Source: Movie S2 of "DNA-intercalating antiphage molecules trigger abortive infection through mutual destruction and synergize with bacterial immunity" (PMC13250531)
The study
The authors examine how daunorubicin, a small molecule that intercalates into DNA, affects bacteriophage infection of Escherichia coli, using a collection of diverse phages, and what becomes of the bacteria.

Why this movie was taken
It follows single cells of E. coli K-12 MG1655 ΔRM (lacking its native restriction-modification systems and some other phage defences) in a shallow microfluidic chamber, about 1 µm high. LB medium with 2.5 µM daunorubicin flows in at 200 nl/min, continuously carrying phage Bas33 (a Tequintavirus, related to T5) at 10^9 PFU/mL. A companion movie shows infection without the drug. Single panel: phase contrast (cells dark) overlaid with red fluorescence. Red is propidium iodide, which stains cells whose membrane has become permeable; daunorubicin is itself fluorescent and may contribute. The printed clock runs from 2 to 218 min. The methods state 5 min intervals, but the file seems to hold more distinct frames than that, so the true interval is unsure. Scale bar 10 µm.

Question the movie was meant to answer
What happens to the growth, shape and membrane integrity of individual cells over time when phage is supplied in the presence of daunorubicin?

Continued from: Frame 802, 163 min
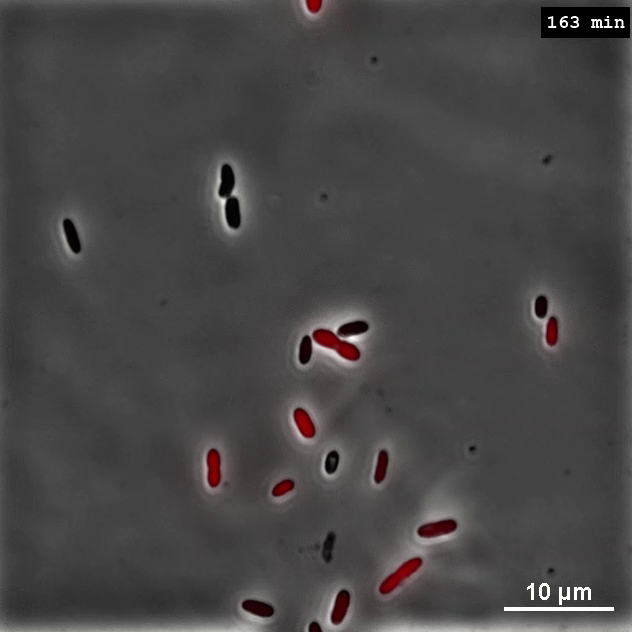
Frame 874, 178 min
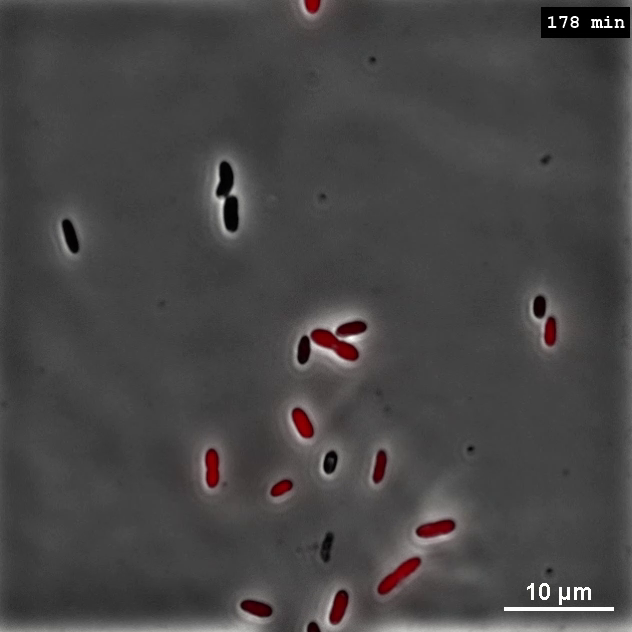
The upper-centre *E. coli* pair keeps growing. Its total length rises from about 5.9 to 6.5 µm, a doubling time near two hours, and the lower half lengthens clearly. The upper half's notch has sharpened and offset a short lobe beside the junction. An off-centre septum is therefore more plausible than I allowed, perhaps misplaced because daunorubicin disturbs the nucleoid, but kinking would still fit. Both halves stay dense and exclude propidium iodide.

Non-growing cells leak further: the upper-right rod of the central cluster, the rod beside the pale oval cell and the lower rods gradually stain more, without shortening or emptying. Such a gradual rise fits slow dye entry, with drug uptake possibly adding. The isolated left rod remains dark and arrested. No second cell has burst 60 min after the first lysis, so productive infection still appears rare here.

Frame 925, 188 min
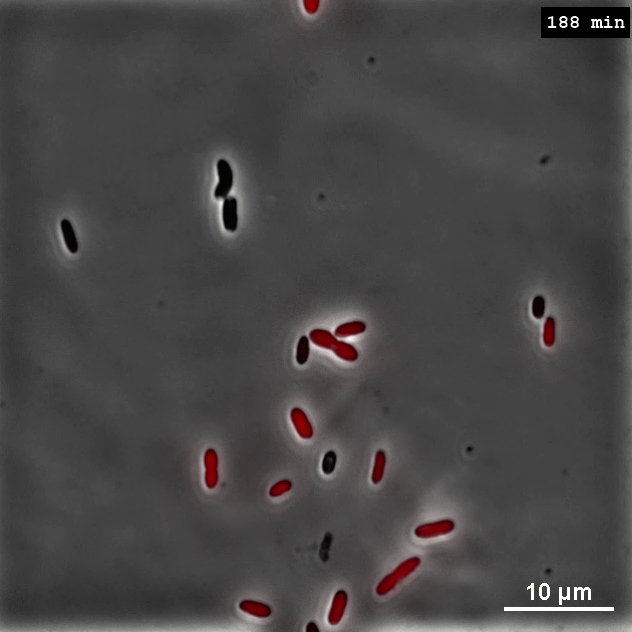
The non-growing *E. coli* continue to lose their permeability barrier cell by cell. The upper-right rod of the central cluster and the left-hand rod along the bottom edge each gain well over half again in propidium iodide signal, and the rod beside the pale oval cell also brightens. All keep their length and density, so dye is probably reaching nucleic acids through a leaky inner membrane inside a largely intact wall, with daunorubicin possibly adding signal. About a dozen cells are now clearly stained, and the most strongly stained ones barely change, consistent with near-saturated binding.

The upper-centre pair extends only from about 6.5 to 6.6 µm because its daughters behave differently. The upper half grows from about 3.1 to 3.3 µm, whereas the dense body of the lower half shrinks from about 3.1 to 2.9 µm and its poles turn pale, as if the cytoplasm had drawn back from the wall there; an optical effect is possible. The upper half has become more smoothly curved without pinching through, which shifts me back from the off-centre septum I favoured at 178 min toward bending. Both halves remain unstained, the isolated left rod stays arrested and essentially dark, and no second cell has lysed.

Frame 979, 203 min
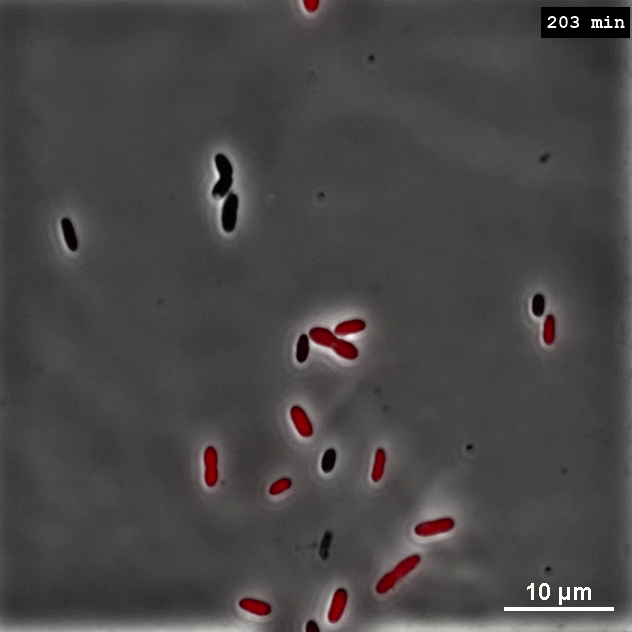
The upper-centre *E. coli* keeps growing, and its halves now look like separate daughters. Total length rises from about 6.5 to 7.1 µm, a doubling time near two hours. The upper half grows from about 3.3 to 3.8 µm; the lower regains dense poles and reaches about 3.4 µm, and its pole has slid alongside the tip of the upper half. Two rods joined end to end by a septum would hardly shift this way, so division has probably finished despite daunorubicin. The upper daughter folds more sharply into two lobes of similar length. The notch, now near midcell, makes a new constriction plausible again, although it remains deeper on one side and bending of a growing, pinned cell could contribute. Its tip beside the junction looks paler. Both daughters still exclude propidium iodide.

The isolated left rod, dark until now, takes up a faint signal along its length from about 198 min, so its barrier is probably beginning to fail too, although daunorubicin may be the source. The oval cell with the long-standing pale interior turns uniformly dense by 198 min. The late-leaking rods gain roughly 25–35% more signal, while the earlier ones are level. No second cell has lysed 85 min after the first burst.

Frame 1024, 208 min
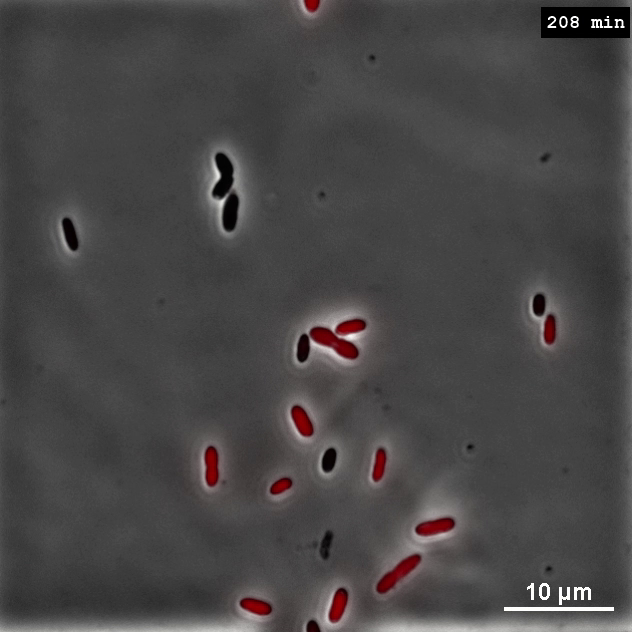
The two upper-centre *E. coli* daughters begin to part in behaviour. The upper one gains about 6% in length in 5 min, from 3.8 to 4.0 µm, while the lower one no longer lengthens and is if anything slightly shorter. The lower also shows a trace of signal above its sister, too weak to call leakage on its own. The upper daughter's tip beside the junction is still slightly pale, but the cell shows no loss of density, so lysis is not starting there. Its sharp midcell fold persists without pinching through, leaving constriction and bending unresolved.

Dark cells are not all equivalent. The isolated left rod, arrested and unstained for more than three hours, now carries only a faint signal, as a cell starting to leak would. The shorter right-hand cell was stained early and has lost about four fifths of its peak signal, though it is still dense. Loss or degradation of its nucleic acids is likelier than membrane repair, and bleaching alone is unlikely because strongly stained neighbours have faded far less under the same light. The strongly stained cells hold their shape and signal, and no second cell has lysed 90 min after the first burst.

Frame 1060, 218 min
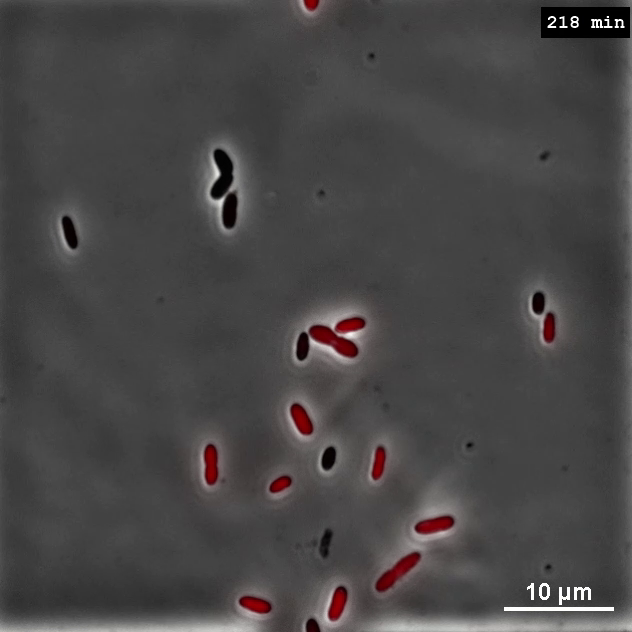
The two upper-centre *E. coli* daughters now diverge clearly. The lower one shortens from about 3.3 to 3.1 µm and, by 218 min, shows a faint signal throughout, so its membrane has probably begun to leak and it may be losing turgor, although daunorubicin may contribute to the signal. A small speck at its junction-side pole, distinct from 213 min, could be escaped contents or a membrane bleb, but the cell stays dense and has not lysed. The upper daughter stays dark and lengthens by about 10%, from 4.0 to 4.4 µm, a doubling time near 70 min. This contrast strengthens the case that their cytoplasms are sealed from each other. The upper daughter's fold opens into a broader bend without pinching, which again favours bending over a septum.

The isolated left rod keeps a faint signal as strong as the lower daughter's, so only the upper daughter still fully excludes dye. Other stained cells barely change. By the end, most cells have stopped growing and leaked without bursting, and only one has visibly lysed. Daunorubicin therefore coincides with rare lysis but not with healthy survival; this movie alone cannot separate drug toxicity from abortive infection.

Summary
*E. coli* normally supports T5-like phages until lysis; under daunorubicin and Bas33, most of these cells instead stop growing and slowly leak. One of 19 cells is stained at 2 min and a second by 13 min. From about 44 min more admit propidium iodide one by one, while largely keeping their rod shape and dense contents. By 218 min about 15 have been clearly permeable at some point. One of these, the lower-right constricted cell, extrudes material from its waist at about 73–78 min and shortens from about 5.1 to 4.5 µm between 44 and 83 min without emptying.

Two cells grow clearly. Between 2 and 64 min the bottom-centre rod lengthens by about a third and the upper-centre rod by about a sixth, so arrest was never universal. The bottom-centre rod's doubling time falls from about 85 to 40–50 min; it constricts from 83 min, stops elongating after 104 min and bursts between 113 and 118 min. The upper-centre rod apparently divides by about 203 min; its lower daughter then shortens and stains faintly, while the upper keeps growing and excludes dye. The isolated left rod grows at most slightly and takes up a faint signal from about 198 min. No wave of lysis follows the single burst.

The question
Partly answered. The movie clearly shows three outcomes: arrest with gradual leakage in most cells (compare 64, 123, 163 and 218 min), slow growth in two, and abrupt lysis in only one (ghost at 123 min). Shape is largely preserved, without general filamentation; stained constricted cells stay joined.

The drug-free companion movie sharpens the contrast. There many cells elongate from the start, one small cell doubling its length within about 45 min; the first burst is seen by 18 min, at least ten cells have burst by about 130 min, and four cells remain dense. Few cells there stain while intact. So with drug both lysis and early growth are rarer, though each condition is represented by one field. Other work finds that daunorubicin inhibits T5 replication in bulk culture (PMC12587450, at 15 µM) and that anthracyclines act on phage DNA after injection, before it replicates (PMC9239200). Adsorption, DNA entry and replication are invisible here and there is no drug-only movie, so drug toxicity and abortive infection look alike. Daunorubicin's own fluorescence makes weak staining uncertain.

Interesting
1. The two earliest-stained cells lose more than half their signal yet stay dense: the shorter right-hand cell falls by about four fifths from its peak, its counterpart in the central cluster by more than half. Cells stained later and more brightly fade by only about a fifth or less after their peak, so bleaching alone is unlikely; nucleic acids may be degraded by phage or host nucleases. The fading is clear, the cause uncertain. Test with a DNA-binding reporter, varied light exposure and phage lacking its early nuclease.

2. The only cell that burst was a growing, nearly divided one, with debris at its midcell, and the lower-right constricted cell let material out at its waist. The unfinished septum may be the weak point, or active metabolism may let phage complete its cycle despite the drug. Confidence is low with two events. Test with phage carrying a late-gene fluorescent reporter, scoring growth before lysis, alongside drug-only cells.

3. The upper-centre daughters diverge, and the upper one becomes sharply bent. Unequal phage hits or drug loads could explain the first, and uneven wall growth, pinning or a faulty septum the second. Growth clearly differs, but the stain in the lower daughter is faint, so confidence is moderate. Test with labelled phage, FtsZ and nucleoid markers, and drug-only cells.

